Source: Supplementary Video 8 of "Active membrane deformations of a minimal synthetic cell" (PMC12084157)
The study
The authors enclose a reconstituted cytoskeleton in giant lipid vesicles (mean radius about 25 µm) and study how it and the membrane affect each other. It contains short stabilised microtubules, kinesin motors, the crosslinker anillin and ATP. The microtubules form bundles that the motors extend. There are no living cells.

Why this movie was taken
It shows one vesicle from confocal images remapped into polar coordinates. The horizontal axis is the angle ϕ around the vesicle, 0 to 2π (the middle tick is printed π/2, although it lies halfway). The vertical axis is the distance R from the vesicle centre, 0 to about 50 µm: the vesicle interior is at the bottom, the outside at the top. Left and right edges are the same direction. The remapping stretches regions near the centre. Colours are not stated for this movie; in the paper's other movies the membrane is red and microtubules white, probably also here. Exact protein concentrations are not stated. Frames are 2.5 s apart; the printed clock (min:s) runs from 00:00 to 02:02.

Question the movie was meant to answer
How does the vesicle outline vary with angle and over time, and do its features stay at one angle or change position?

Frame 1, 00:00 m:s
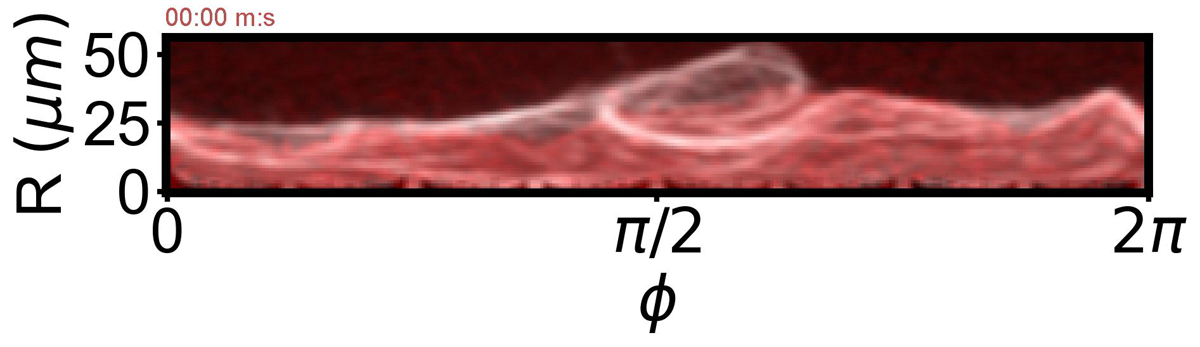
This vesicle is a deformable lipid bag holding an active skeleton. Anillin crosslinks the short stabilised microtubules into bundles, and kinesins spend ATP sliding the filaments past one another, so the bundles lengthen. Inside a closed membrane, a growing bundle must bend, buckle or push the membrane outward, while membrane tension and bending stiffness push back and can redirect or compress it. The filaments are stabilised, so extension should come from motor sliding rather than polymerisation. Following the outline's radius at every angle will show whether deformations hold their direction, travel around the vesicle, or collapse and form again elsewhere.

The vesicle is already far from spherical, since a sphere would give a flat line here. Over roughly the first third of directions the membrane lies near 22–27 µm, but just past the halfway direction it bulges to about 50 µm, with lower shoulders of about 35 µm near 1.4π and 1.9π. Such a shape needs spare membrane area and probably sustained internal force. A bright curved band closes off the base of the large bulge; it is probably a bent microtubule bundle, though a membrane fold could look similar, and remapping exaggerates its curvature. One frame cannot show whether these protrusions are growing or moving.

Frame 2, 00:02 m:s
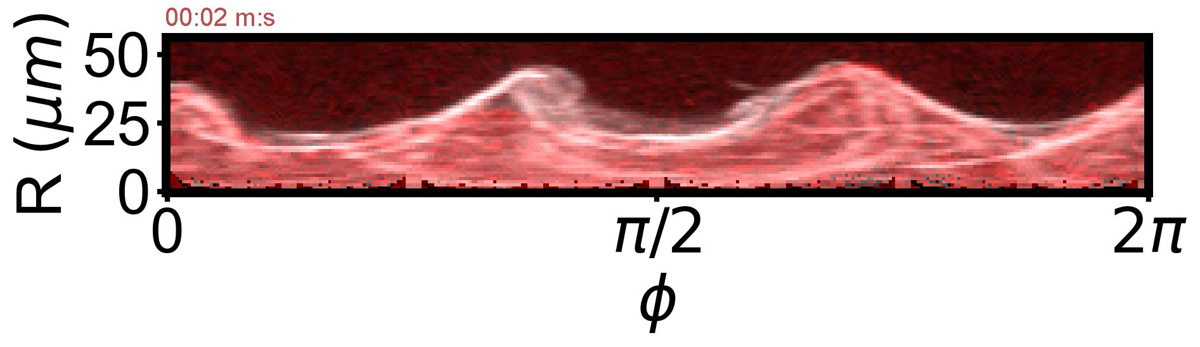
The vesicle has gone from one dominant bulge to three lobes, so its outline does not hold its direction even for one frame step. The membrane just past halfway, which reached about 50 µm, is now a trough near 20–25 µm. Lobes of about 45 µm stand near 0.75π and 1.4π, with a third of about 40 µm across the 0/2π join.

The study's confocal projection of this same vesicle (Video 1) has an image between these two. In it the pointed shoulder near 1.9π slides to the join, while the bulge flattens into a side between two new corners near 0.8π and 1.3π, which then stand out as lobes.

A shift of some 25 µm implies about 10 µm/s by the printed clock, or 5 µm/s by Video 1's clock, which puts these frames 5 s apart. Kinesin clusters in similar bundles moved at roughly 0.3–0.6 µm/s (PMC9730755). Many sliding filaments can add their speeds along a bundle, but sudden release of a buckled bundle probably contributes. The map's centre is fixed in space and the whole vesicle moved about 6 µm away from the old bulge, so only part of the change is drift.

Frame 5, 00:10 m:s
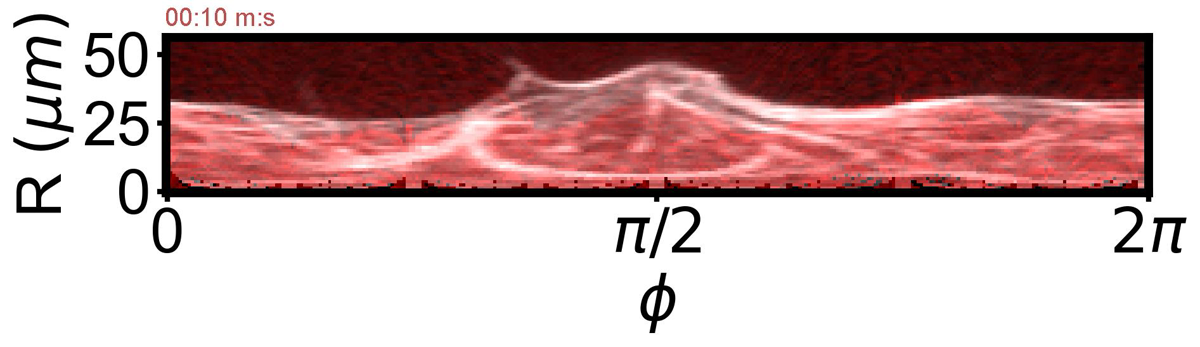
The vesicle consolidates its three lobes into one broad bulge, filling the trough between the two tall ones. The lobe at the join first turns to about 0.3π, shrinking to 36 µm, and then flattens. The lobe near 1.4π sharpens past 50 µm and swings the other way, to 1.2π and then close to π. The membrane at π therefore jumps from about 29 to 47 µm because this lobe arrives there, while the opposite side relaxes to about 27–33 µm.

A band, probably a microtubule bundle, now underlies the bulge, and a brighter radial strand reaches toward its apex. The band looks strongly curved, but a nearly straight bundle passing close to the centre maps to a U. Bundles that turned or unbent probably redirected the force, with spare membrane and fluid redistributing as the old tips lost support.

A tip stays near 0.7–0.8π throughout, now a small spike on the bulge's shoulder, and a faint thin process appears near 0.27π. Some features thus persist for several steps while others travel, and the two travelling lobes turned in opposite senses, which argues against simple whole-vesicle rotation.

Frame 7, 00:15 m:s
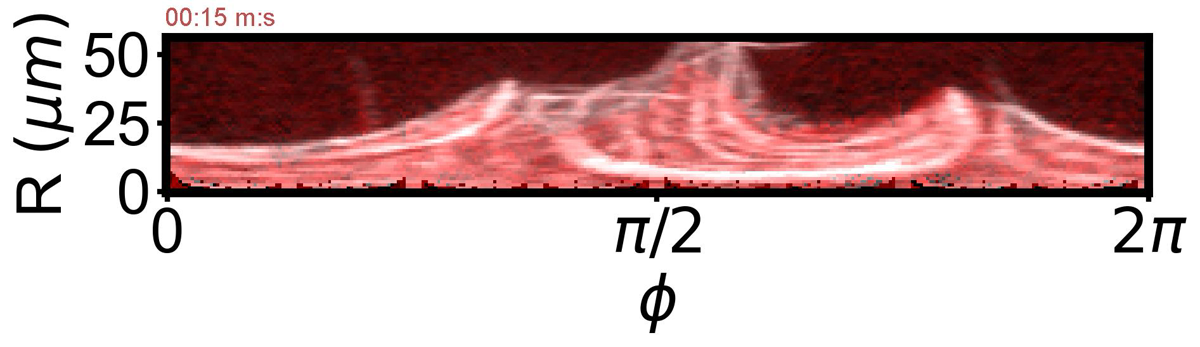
The vesicle pushes its bulge into a tall protrusion while the opposite side draws in. The outline near the join falls from about 33 to 16 µm, but the vesicle's centre also shifts about 10 µm toward the protrusion relative to the map's fixed centre. More than half of this fall is therefore the body moving; the rest is probably enclosed fluid and spare membrane shifting toward the protrusion. The protrusion first widens past the plotted range, then narrows near 1.1π, staying close to its earlier direction; in Video 1 it reaches about 65 µm from the map's centre.

In the second step, shoulders near 0.7π and 1.6π sharpen into tips of about 40 and 37 µm. The tip near 0.7π had first sunk to about 31 µm, so it flattened and regrew rather than simply persisting.

A bright band, probably a microtubule bundle, now crosses near the centre and runs into the 1.6π tip, as expected if it pushes the membrane there. Its U shape fits a nearly straight strut. The faint process lengthens and shifts from 0.27π to about 0.4π, so a thin tube also persists here.

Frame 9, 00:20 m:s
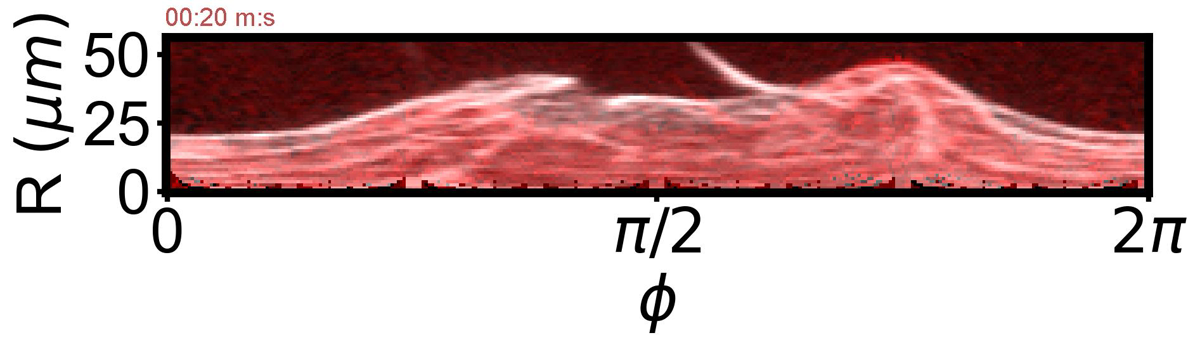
The vesicle gives up the wide base of its tall protrusion and builds a lobe beside it, mostly within the first 2.5 s. Near 1.1π only a thin, microtubule-rich strand still runs beyond the plotted range, slanting from about 1.3π. It is probably a bundle inside a narrow membrane tube, although no separate membrane sheath can be resolved.

The neighbouring notch fills as the 1.6π tip rises to about 48 µm near 1.5π, then rounds into a dome. A radial strand leads into this lobe, and a microtubule band lies just beneath its membrane cap. This strengthens the case for a bundle pushing there, perhaps bending or splaying as the membrane resists. The 0.7π tip first grows to about 47 µm, then leans to 0.83π and shortens.

The join side stays near 16 µm before recovering to about 20 µm, so fluid and membrane from the protrusion's base probably moved mainly into its flanks, or out of plane. Features therefore persist briefly while changing shape and drifting.

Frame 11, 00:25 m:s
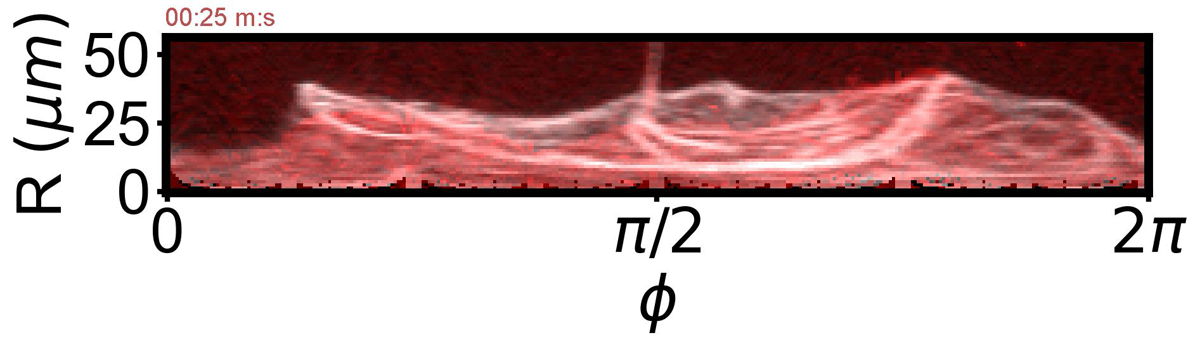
The vesicle stretches between two tips, and a microtubule bundle now appears to link them. Its 0.83π tip first disappears into a broad plateau with a steep edge near 0.25π; that edge then sharpens into a tip of about 39 µm as the plateau sinks to about 26 µm near 0.75π. Images between these frames in Video 1 show a dome leaning over until its leading edge sharpens, so this is a lobe turning and reshaping rather than a tip sliding.

The linking band runs from the new tip, within about 10 µm of the centre, to the lobe near 1.58π, about 43 µm high. It spans more than π, which a straight rod cannot, so if it is one bundle it is bent; it arcs around the drawn-in join side. This is consistent with compression by the membrane, although overlapping bundles in projection could mimic it.

The thin protrusion persists, its base swinging from about 1.3π to π. Microtubule strands fan inward from its foot, supporting a bundle-filled tube anchored in the network; the network's rearrangement probably swings it. The join draws in to about 12–15 µm, while new shoulders appear near 1.15π and 1.85π.

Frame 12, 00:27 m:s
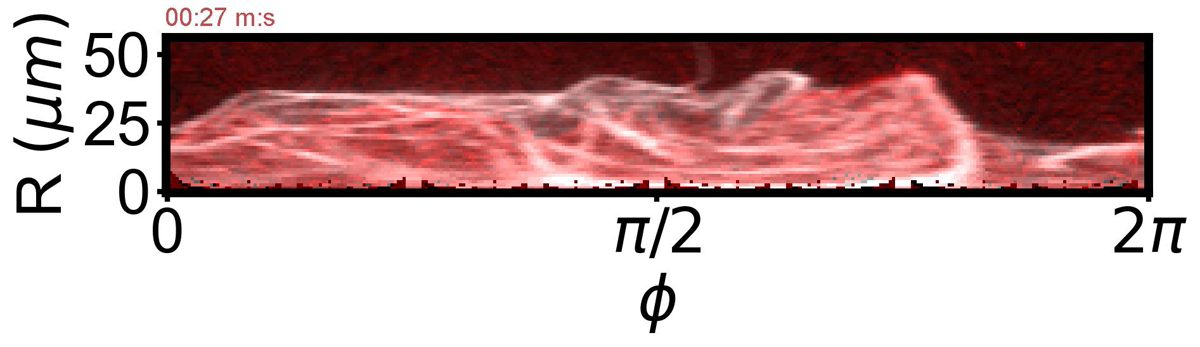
The vesicle blunts its pointed end, which turns from 0.27π to about 0.15π and becomes the corner of a rounded side, probably because the bundle supporting that tip has swung away. The dip behind the tip, about 26 µm, fills to a level plateau of about 36 µm from roughly 0.15π to 0.8π. A constant radius means a circular arc; microtubules line it, so bent filaments as well as membrane tension may set its shape.

The opposite flank, near 1.75π, falls from about 33 to 17 µm as the rounded pouch that filled it shrinks into a notch. The vesicle's centre moves only about 5 µm away from this flank, so most of the fall is a real change of shape.

The 1.5–1.6π lobe persists at about 43 µm with a steeper side, lined by a bright microtubule band that plunges to the centre. A second steep strand rises near 0.7π, almost opposite; if they join, they form a nearly straight strut rather than the bent link suggested earlier. The thin protrusion is only a faint curved trace near 1.1π because most of it lies beyond the plotted range; Video 1 shows it still attached and at least 35 µm long. A curled lobe, about 43 µm, appears near 1.25π.

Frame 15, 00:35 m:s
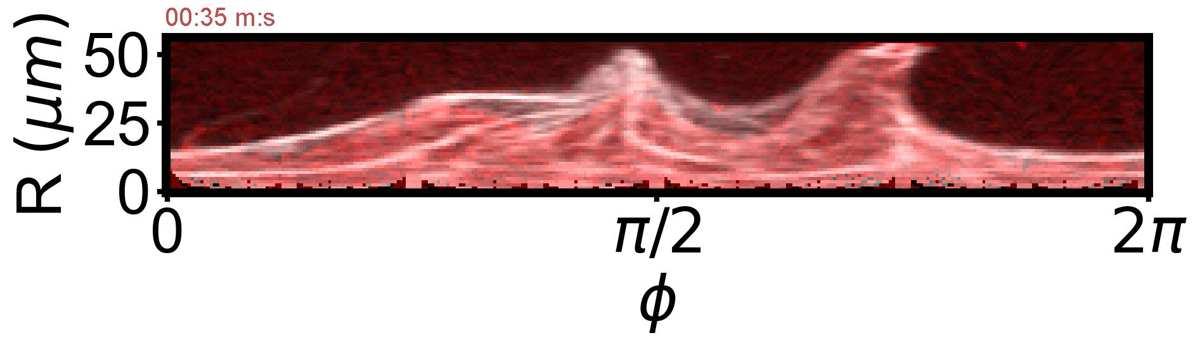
The vesicle concentrates its deformation into two tall tips, consistent with microtubule bundles pushing locally on the membrane. The lobe near 1.5π holds its direction and grows steadily from about 43 µm to beyond the plotted range, its end now hooking sideways. During its growth the membrane caps the microtubules, as expected if the skeleton pushes from inside. The second tip moves instead: a peak of about 44 µm near 0.7π broadens toward 0.95π, then sharpens there to about 52 µm around a bright radial strand, probably as a bundle swings and its ends gather.

The curled 1.25π lobe is absorbed, leaving a trough near 30 µm. The membrane there is slightly concave, as at the base of pulled-out protrusions. The thin protrusion still shows as faint processes near 1.0–1.2π, then is gone by 00:35; in Video 1 its last visible stretch ends at the new 0.95π tip.

The join side draws in to about 14 µm, but the vesicle's centre shifts about 7 µm away from the join, which accounts for much of this.

With the tips only about 100° apart, a single straight strut no longer fits; a bent link or separate bundles are likelier.

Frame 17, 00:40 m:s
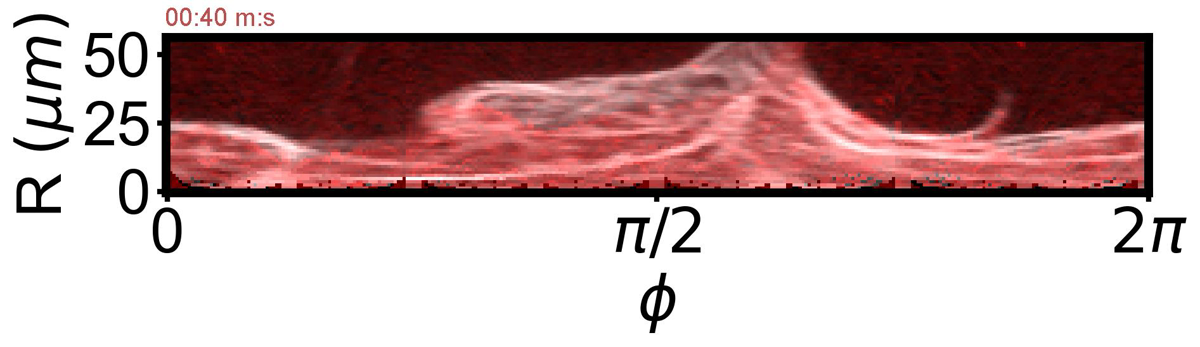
The vesicle abandons its two-tip shape, gathering its deformation into one tall protrusion with a broad flank. The protrusion that had grown near 1.5π swings to about 1.3π, then 1.2π, still beyond the plotted range, so holding its direction was temporary. The tip near 0.95π first spreads into a dome of about 49 µm, then flattens to roughly 40 µm. The notch between them fills, and the flank ends in a steep, overhanging edge near 0.5π. Microtubules fill the dome and protrusion, and a curved band runs from near the centre toward the protrusion's foot, consistent with a bending bundle sweeping it sideways.

As it swings, a thin curved process emerges near 1.5–1.6π, where its hooked end had been. Video 1 shows the hook left behind as a tube that shortens from about 24 to 16 µm, as expected for a membrane tube retracting under tension. The join side recovers from about 14 to 25 µm even though the vesicle's centre moves about 5 µm farther from it, so membrane and fluid really return there.

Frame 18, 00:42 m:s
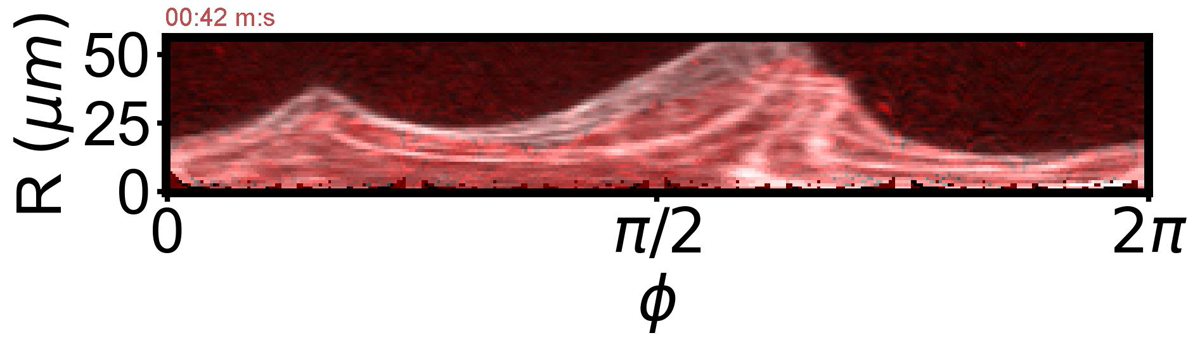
The vesicle lengthens into a spindle, probably because microtubule bundles align along one axis and push on both ends. The protrusion near 1.2π stays beyond the plotted range with a broader foot, while a blunt tip of about 38 µm forms near 0.3π, where the membrane was only about 18 µm from the centre. The flank with the overhanging edge sinks from about 36 to 23 µm near 0.6π, and the opposite side falls from about 20 to 13 µm. In Video 1 the whole body lengthens from about 100 to 113 µm and narrows from 65 to 52 µm while its centre hardly moves, so fluid and membrane probably move from the flanks toward the ends.

Microtubule bands follow the sunken flank from the new tip toward the protrusion. Their shallow U shape fits nearly straight struts passing beside the centre, perhaps after a bent bundle straightened. Strands still curl near the protrusion's foot, so not all are aligned. The thin process is gone, completing its retraction: Video 1 last shows it at about 15 µm.

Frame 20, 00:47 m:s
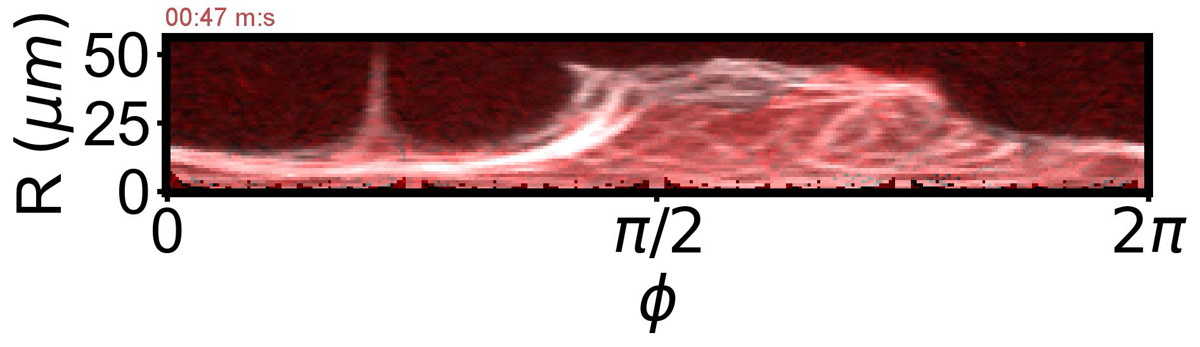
The vesicle gives up its spindle within two frames and becomes a broad body trailing one thin tube. Its blunt tip first leans and sharpens to about 44 µm near 0.37π, then reappears as a spike beyond the plotted range near 0.43π, rising from membrane only about 15 µm from the centre. Images between these frames in Video 1 show one tip drifting and drawing out continuously, so this is a single feature. It is probably a membrane tube held out by a slim microtubule bundle while tension empties its wide base.

The opposite protrusion spreads into a dome, then a lobe of about 40–48 µm from roughly 0.8π to 1.5π, ending in a sharp, overhanging corner. A bright microtubule band lines the drawn-in side and sweeps up into that corner, probably pushing it out; in Video 1 it is nearly straight. Near 1.4–1.5π, strands instead form a closed loop that remapping alone would not create, suggesting buckled bundles. Alignment along one axis was therefore brief.

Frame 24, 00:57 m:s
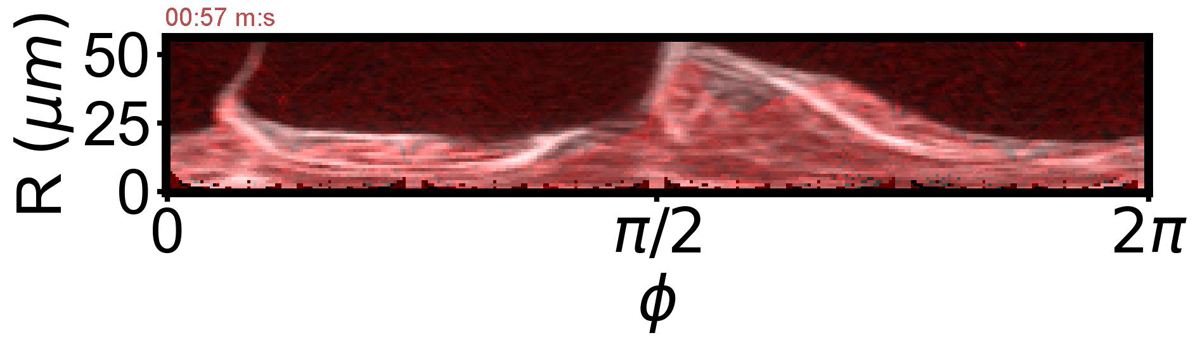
The vesicle returns to a two-ended shape, with a thin tube and a tapered protrusion now nearly opposite each other. The tube persists but reverses its earlier drift, its outer part moving steadily from about 0.43π to 0.19π. Its foot moves more unevenly, from about 0.48π to 0.26π in one step, and ends near 0.13π, leaving a kink near 30 µm. The body's centre shifts only about 2 µm overall, so rearranging bundles at the foot probably drag it while the outer tube lags. Microtubules converge under the foot as the membrane rises into a cone with concave flanks, as expected for a tube under tension.

The broad lobe breaks up. At 00:50 the drawn-in side lies only about 10 µm from the centre, and the bright band along it seems to curl into a loop near 0.75–0.95π. Video 1 shows instead a nearly straight bundle spanning the body, with a dim membrane cap beyond it. That cap's corner recedes as the band turns, and a peak appears near 1.06π, where the band's end now meets the membrane, and persists beyond the plotted range. A second peak near 1.5π, about 49 µm, collapses within one frame. A bright bundle descends from the surviving peak along its flank, probably helping support it.

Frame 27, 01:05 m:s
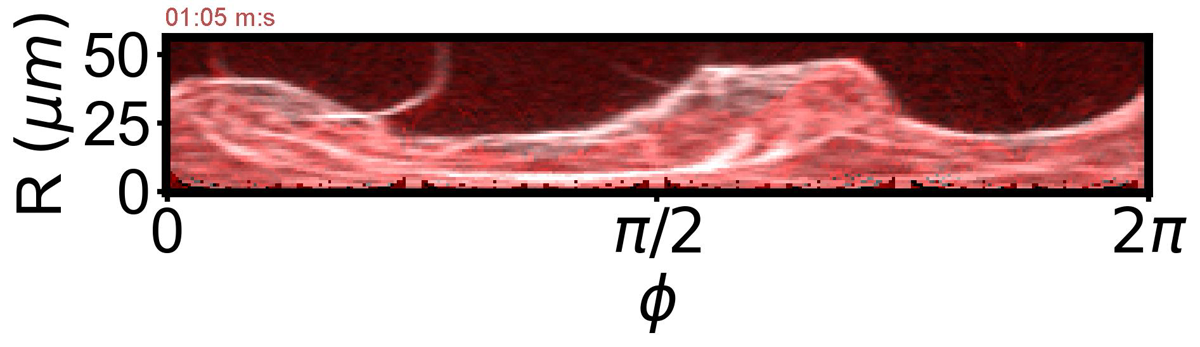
The vesicle trades its tapered protrusion for two broad lobes, probably because its microtubule bundles realign into a link between them. The peak near 1.06π first shifts to π, narrows to a cusp as a notch of about 35–40 µm opens behind it, then thins to a faint process. The shoulder at 1.42π grows from about 40 to 48 µm, and the notch fills into a lobe spanning roughly 1.1–1.45π. Meanwhile the join side swells from about 20 to 40 µm; the vesicle's centre moves about 13 µm toward the join, so most of this is the body drifting.

By the end a bright bundle runs from the join-side lobe, within about 5 µm of the centre, into the other lobe. It spans roughly π, so it could be a nearly straight strut pushing both ends apart.

The tube reverses again and divides. Midway a U appears beside it: Video 1 shows two branches meeting in a Y, whose shared stalk shortens until its junction reaches the body and the branches separate, as if two bundles inside one tube unzip. One branch then leans from 0.48π to 0.56π; the other remains only as a faint process near 0.08π. Tubes thus outlast lobes but hold no fixed direction.

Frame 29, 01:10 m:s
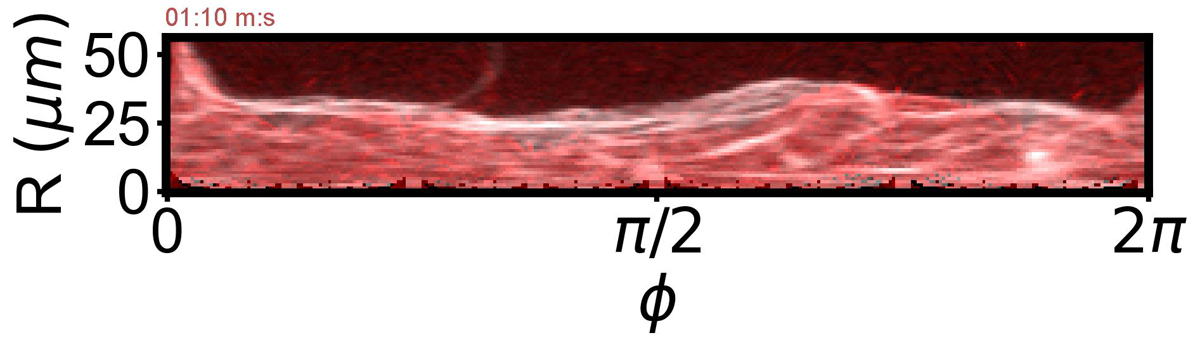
The vesicle rounds up its body and pushes out one narrow tip, probably because the bundles that stretched it between two lobes have come apart as a link. The join-side lobe first sharpens to about 49 µm near 0.14π, then narrows and drifts to about 0.03π, passing the plotted range. Its concave flanks suggest membrane tension drawing in around a gathered bundle end.

The opposite lobe flattens more gradually to a crest of about 41 µm near 1.27π. Both sides of the waist fill, from about 20 to 26 µm near 0.7π and from 20 to 33 µm near 1.7π. Drift of the body, about 6 µm here, could not raise both, so fluid probably returns from the lobes.

The bright near-central link gives way to curved bands either side of the centre, with loops near 1.5π, then to dispersed strands and a compact bright spot near 1.77π, perhaps a bundle turned end-on. The strut was therefore brief. The old tube drifts to about 0.67π while its microtubule signal weakens. Video 1 shows it still attached and running out of view, so it has not retracted; its filaments are probably withdrawing or thinning.

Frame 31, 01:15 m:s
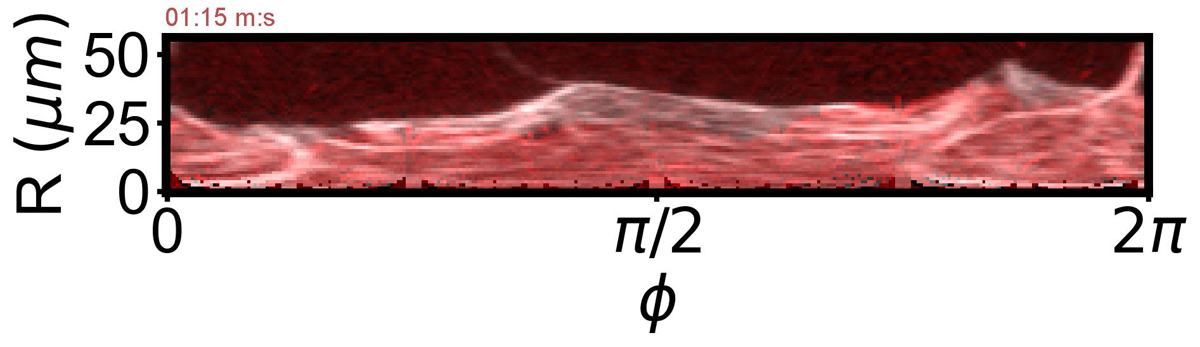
The vesicle redistributes its outline around two features that last, the narrow tip at the join and the faint tube, as bundles beneath them fold into a loop. The tip drifts only from 0.03π to 1.98π, still beyond the plotted range, while the membrane on one side falls from about 32 to 24 µm and on the other rises to 37 µm. A neighbouring lobe grows to about 47 µm near 1.7π as the old 1.27π crest flattens to about 31 µm.

A bright band beneath the drawn-in side becomes a hairpin near 0.27π, facing another near 1.53π. A straight strut never doubles back in angle, so these are probably the ends of one buckled loop passing close to the centre; Video 1 shows such a loop opening toward the join tip.

The tube's outer part stays near 0.69π while its foot jumps from about 0.57π to 0.8π; a lobe then rises there to about 40 µm, as a bulge near 0.5π subsides. The network probably drags the foot. The tube survives although it stays dim, so a tube may outlast most of its filaments.

